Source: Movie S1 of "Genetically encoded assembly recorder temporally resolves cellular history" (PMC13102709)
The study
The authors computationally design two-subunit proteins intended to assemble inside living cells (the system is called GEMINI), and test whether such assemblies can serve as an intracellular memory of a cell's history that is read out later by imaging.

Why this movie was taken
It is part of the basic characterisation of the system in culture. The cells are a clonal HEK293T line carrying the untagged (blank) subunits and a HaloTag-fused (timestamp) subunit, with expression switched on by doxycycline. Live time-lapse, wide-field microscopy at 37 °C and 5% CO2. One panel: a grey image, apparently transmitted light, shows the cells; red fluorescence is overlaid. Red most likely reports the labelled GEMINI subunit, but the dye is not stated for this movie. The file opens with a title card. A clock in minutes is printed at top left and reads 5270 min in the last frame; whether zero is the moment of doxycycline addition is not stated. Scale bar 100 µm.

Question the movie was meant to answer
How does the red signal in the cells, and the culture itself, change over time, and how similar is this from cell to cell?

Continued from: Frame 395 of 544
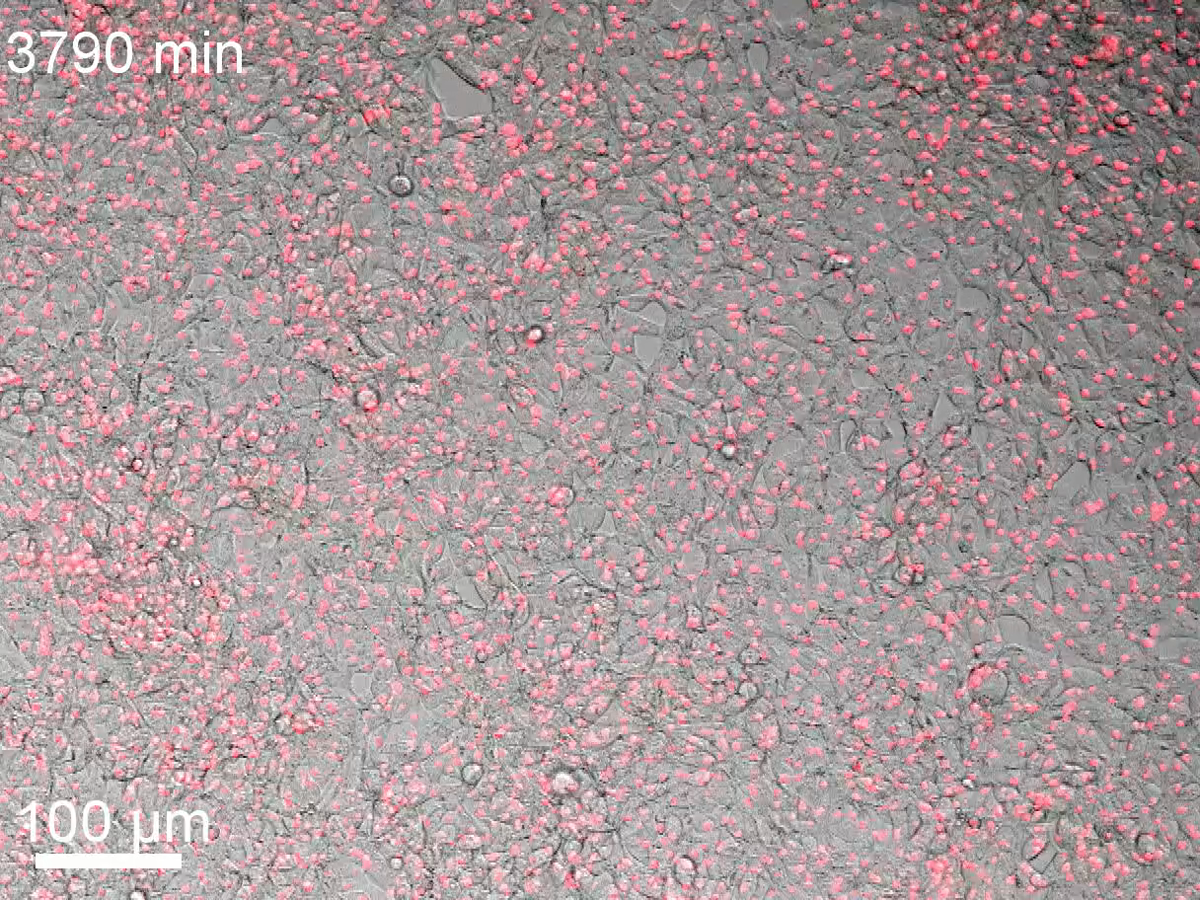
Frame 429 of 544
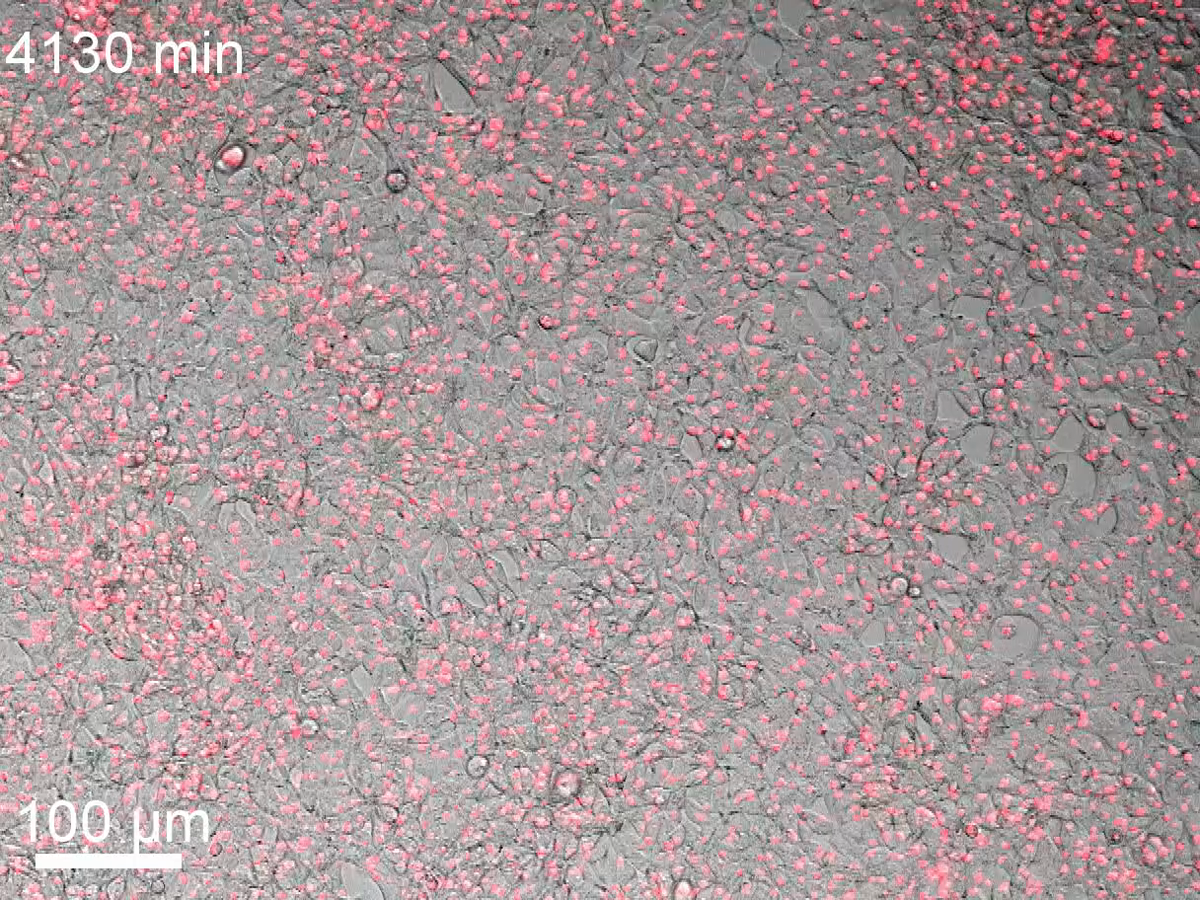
The HEK293T sheet is redistributing tension rather than simply giving way. The opening below the upper margin is widest at about 3850 min and narrows markedly by 4130 min, so its widening was partly reversible, and the mid-sheet openings largely close. In the sparse region, though, openings become more distinct, and cells between them are drawn into thin bridges, probably because fewer neighbours there can share the pull.

Toward the upper dense side, one cell rounds abruptly between 3840 and 3880 min and stays round for about four hours, with strong label filling much of it. A clear space appears beside it only afterwards, consistent with lost adhesion letting neighbours separate. Contraction or stacking could gather several assemblies, so the brightness need not mean new synthesis. In mid-sheet, another round cell turns angular between about 3780 and 3860 min and merges back into the sheet, probably respreading. The collapsed cell bordering the sparse region, by contrast, leaves a compact, label-bearing body that drifts over its neighbours until at least 4040 min.

Elsewhere, GEMINI assemblies keep a similar size, with no wave of small puncta, so they remain stable through this remodelling.

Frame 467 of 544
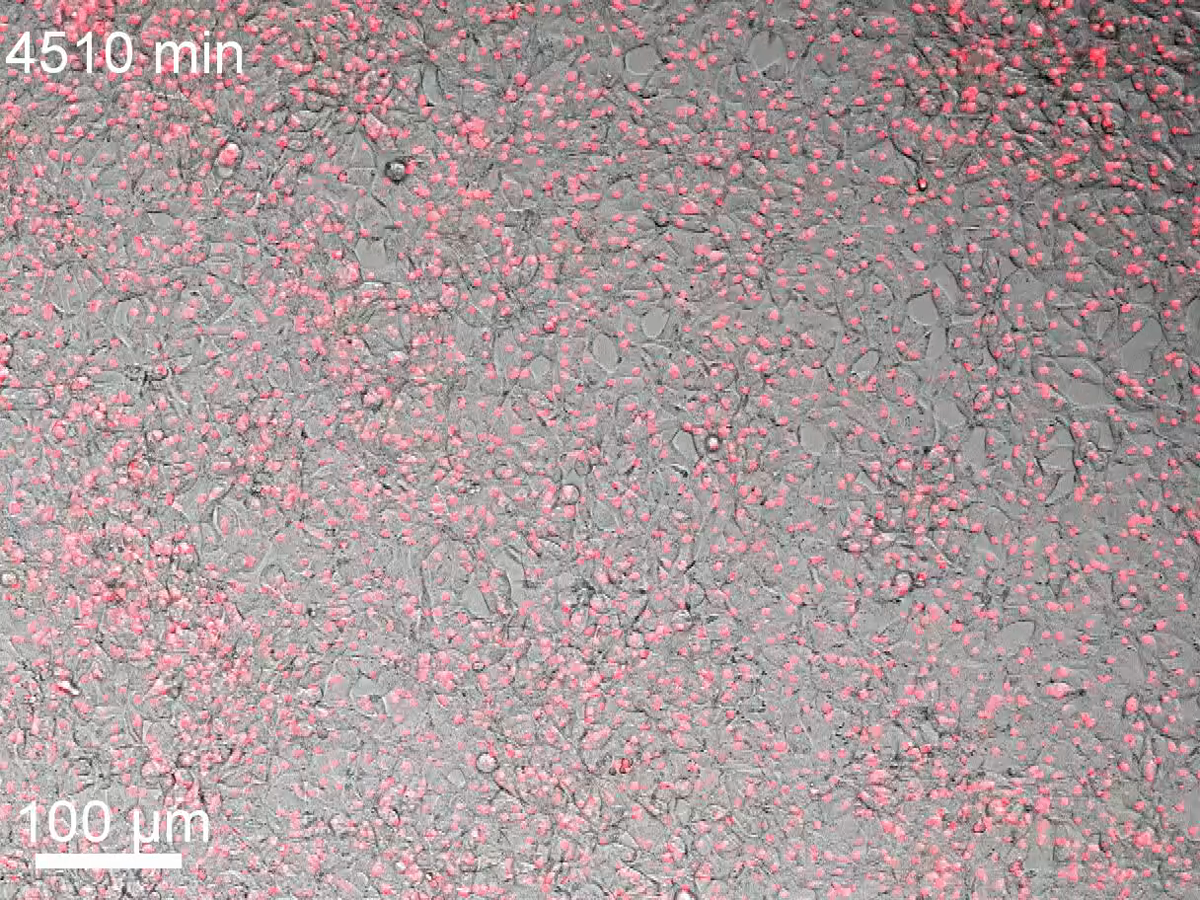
The HEK293T sheet keeps opening and resealing at many sites, as cells pull on one another and respread. In the sparse region, two openings sharpen by about 4320–4380 min and then narrow, while one farther toward the sheet's edge appears by 4320 min and keeps widening to 4510 min. The larger older openings there lengthen, then partly close. The opening below the upper margin nearly closes by 4330 min, rounds out again by 4370–4450 min, then shrinks to a slit by 4490 min. Openings are also distinct in mid-sheet, where cells are more closely packed, so low local density, which I blamed earlier, cannot be the only cause. Rising tension, weaker adhesion or unseen cell loss could contribute.

The strongly labelled round cell in the upper sheet stays round to 4510 min, with its label neither dimming nor spreading out, so it has failed to respread for more than ten hours, far longer than ordinary mitosis. A clear space persists along one side of it. The round cell near the upper dense patch also stays round, with label beside it, and does not break up.

Elsewhere, GEMINI assemblies keep their size without new small puncta, so slow growth and a plateau remain indistinguishable.

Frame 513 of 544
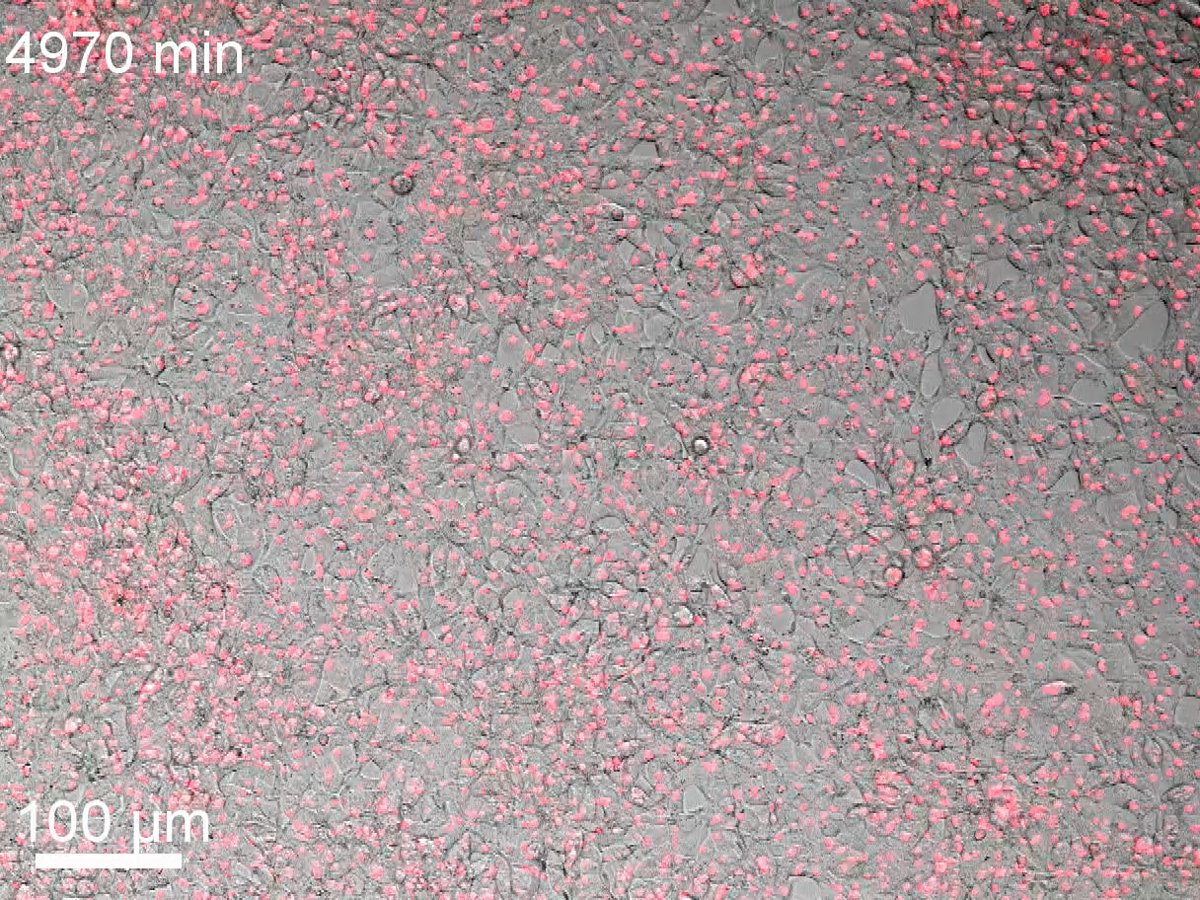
The HEK293T sheet is still remodelling without overall breakdown: cells in the sparse region pull away from one another while neighbours reseal elsewhere. The opening toward the sheet's edge widens until about 4820 min, then stays broad. Nearer mid-sheet, a chain of openings persists between thin cellular bridges, and its upper member enlarges. Yet the broad opening between these sites shrinks after about 4820 min, and those below the upper margin largely close. Such opposite outcomes among near neighbours fit local tension and respreading better than uniform loss of adhesion.

Cell loss also contributes. The strongly labelled round cell in the upper sheet, round for about seventeen hours, vanishes between 4870 and 4880 min, leaving a smooth, cell-sized space that neighbours partly close by 4960 min. No fragments remain, so it probably detached and carried its assemblies away.

In the cluster beside the sparse region, two label-bearing round cells lie together by 4970 min, where one was distinct at 4510 min. The second balls up beside the first at about 4810–4830 min, where a spread cell already held puncta, so a rounding neighbour explains it better than division.

Elsewhere, GEMINI assemblies remain discrete and similar in size, with no wave of small puncta. They therefore appear durable, though slow growth and a plateau still look alike.

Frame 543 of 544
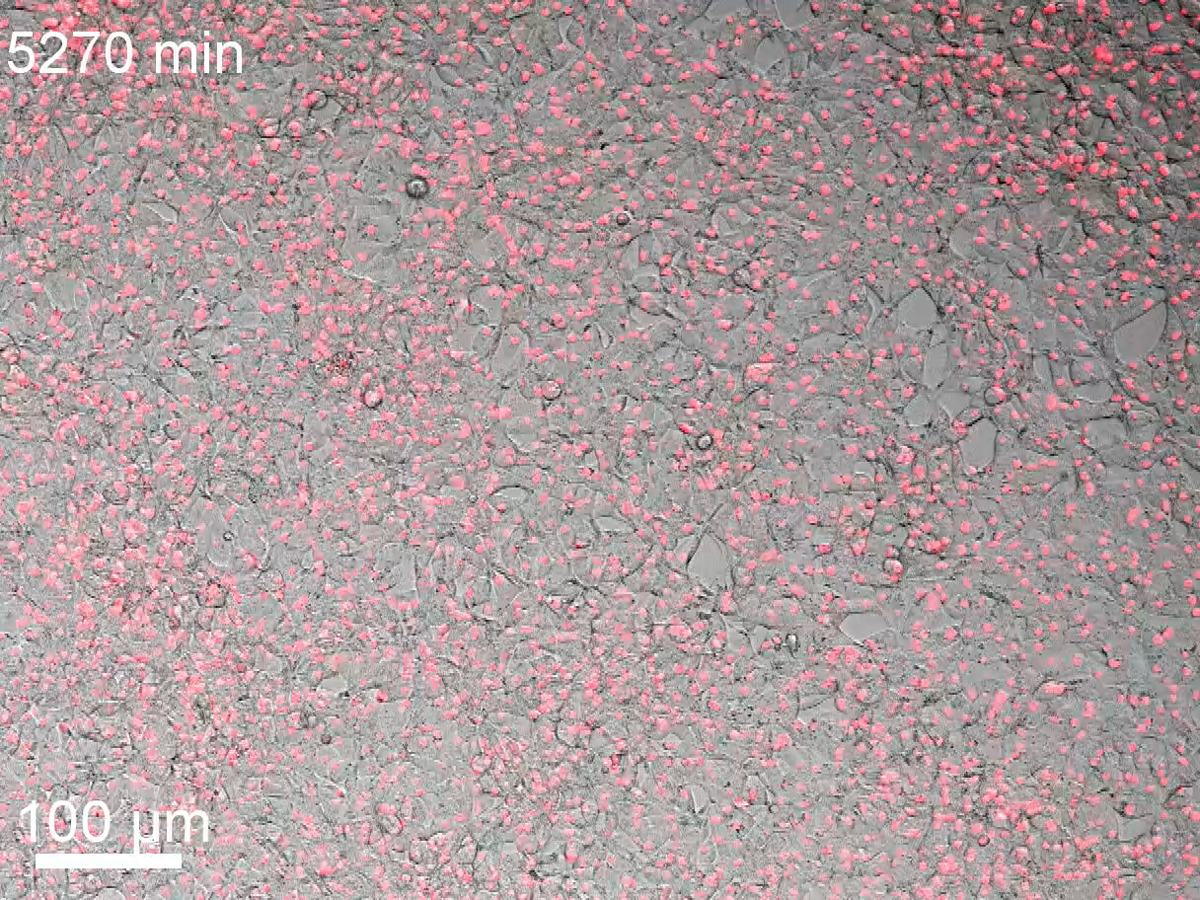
The GEMINI assemblies end the recording as durable, discrete bodies across nearly the whole HEK293T sheet, still similar in size and without a wave of small new puncta. Early, widespread nucleation followed by capture of subunits on existing bodies remains the best explanation. This display cannot separate slow late growth from a plateau, but the study's companion recording of single particles (Movie S2), in which projected area is still rising slowly after about 48 h, favours continued growth at least that long. Nor can this single signal show whether subunits were laid down in time order.

The sheet keeps adjusting its tension. Two small gaps toward mid-sheet, already faintly open at 4970 min, widen by about 5110–5170 min, and both persist, while the chain between thin bridges changes shape without closing.

The two label-bearing round cells remain together until about 5190 min; only one small round body is distinct at 5270 min, so the other has probably respread, shrunk or detached. The small refractile cell that was round at the start is still round, so some failure to spread predates the assemblies. Elsewhere, a dark, granular, label-bearing cluster appears by 5190–5220 min, probably another dying cell.

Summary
Doxycycline makes the HEK293T cells produce blank and HaloTag-fused GEMINI subunits, which are designed to assemble inside the cell. No bodies were visible at 10 min. Faint signal rose in a few crowded patches of neighbours between about 60 and 140 min, distinct puncta followed at 180–230 min, and they were widespread by 270 min. That lag fits subunits accumulating to a nucleating concentration, if induction was near time zero. Puncta multiplied steeply until about 400–580 min and slowly to about 1050 min, while each gained label. Existing bodies probably captured new subunits and kept the soluble pool too dilute to nucleate many more. From about 1250 min to 5270 min puncta stayed discrete, changed little in apparent width and rose in number by only about a tenth. Their brightness had by then reached the top of the displayed range, so this apparent plateau does not show that growth stopped.

The sheet meanwhile stayed largely intact. Scattered cells rounded, died or detached, and openings formed and resealed repeatedly, becoming more prominent from about 3500 min.

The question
Partly. Labelled subunit changes from no visible bodies (frame 17) to widespread puncta (frame 43), which grow (frames 105–141) and then persist (frames 159–543). The study's Movie S2 fills part of the gap: all ten tracked particles gain projected area severalfold over about 48 h, at a slowing rate and without a clear stop. How similar cells are remains uncertain. Apparent widths are alike but lie near the blur limit, brightness varied clearly between puncta before the display limit was reached, and Movie S2 shows dim, small particles beside bright, large ones. Early onset was patchy, and packing changes local density. Cell borders are too faint to count assemblies per cell or follow inheritance. The culture survives, with scattered deaths and sheet remodelling, but without an uninduced control neither can be attributed to GEMINI. One signal cannot reveal time-ordered layers, so memory itself is not tested here.

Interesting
First, puncta number rose only about a tenth between 1250 and 5260 min. If cells kept dividing, daughters lacking an assembly should eventually nucleate one, so either division was limited, inheritance was shared, or synthesis fell. I am moderately sure of the near-constant number, unsure of the cause. Nuclear and membrane markers with lineage tracking, plus a second HaloTag dye to detect new subunits, would separate these.

Second, label remained with several dead cells' fragments, for over four hours in one case (2590–2890 min). Assemblies may outlast their hosts, or neighbours may engulf them and acquire a false record. I am moderately sure of persistence, unsure of ownership. A death marker and mixed cultures with differently labelled assemblies would test this.

Third, a few cells stayed round for tens of hours with different ends. One was round from before any assembly to the last frame; one collapsed after about 46 h (frames 372–395); one with strong label vanished within 10 min, leaving a cell-sized hole (frames 503–504). So rounding need not come from assembly load, and cell loss opens at least some gaps, whereas others formed without visible death and more probably reflect local tension. Uninduced controls, a death marker and myosin inhibition would separate these causes.

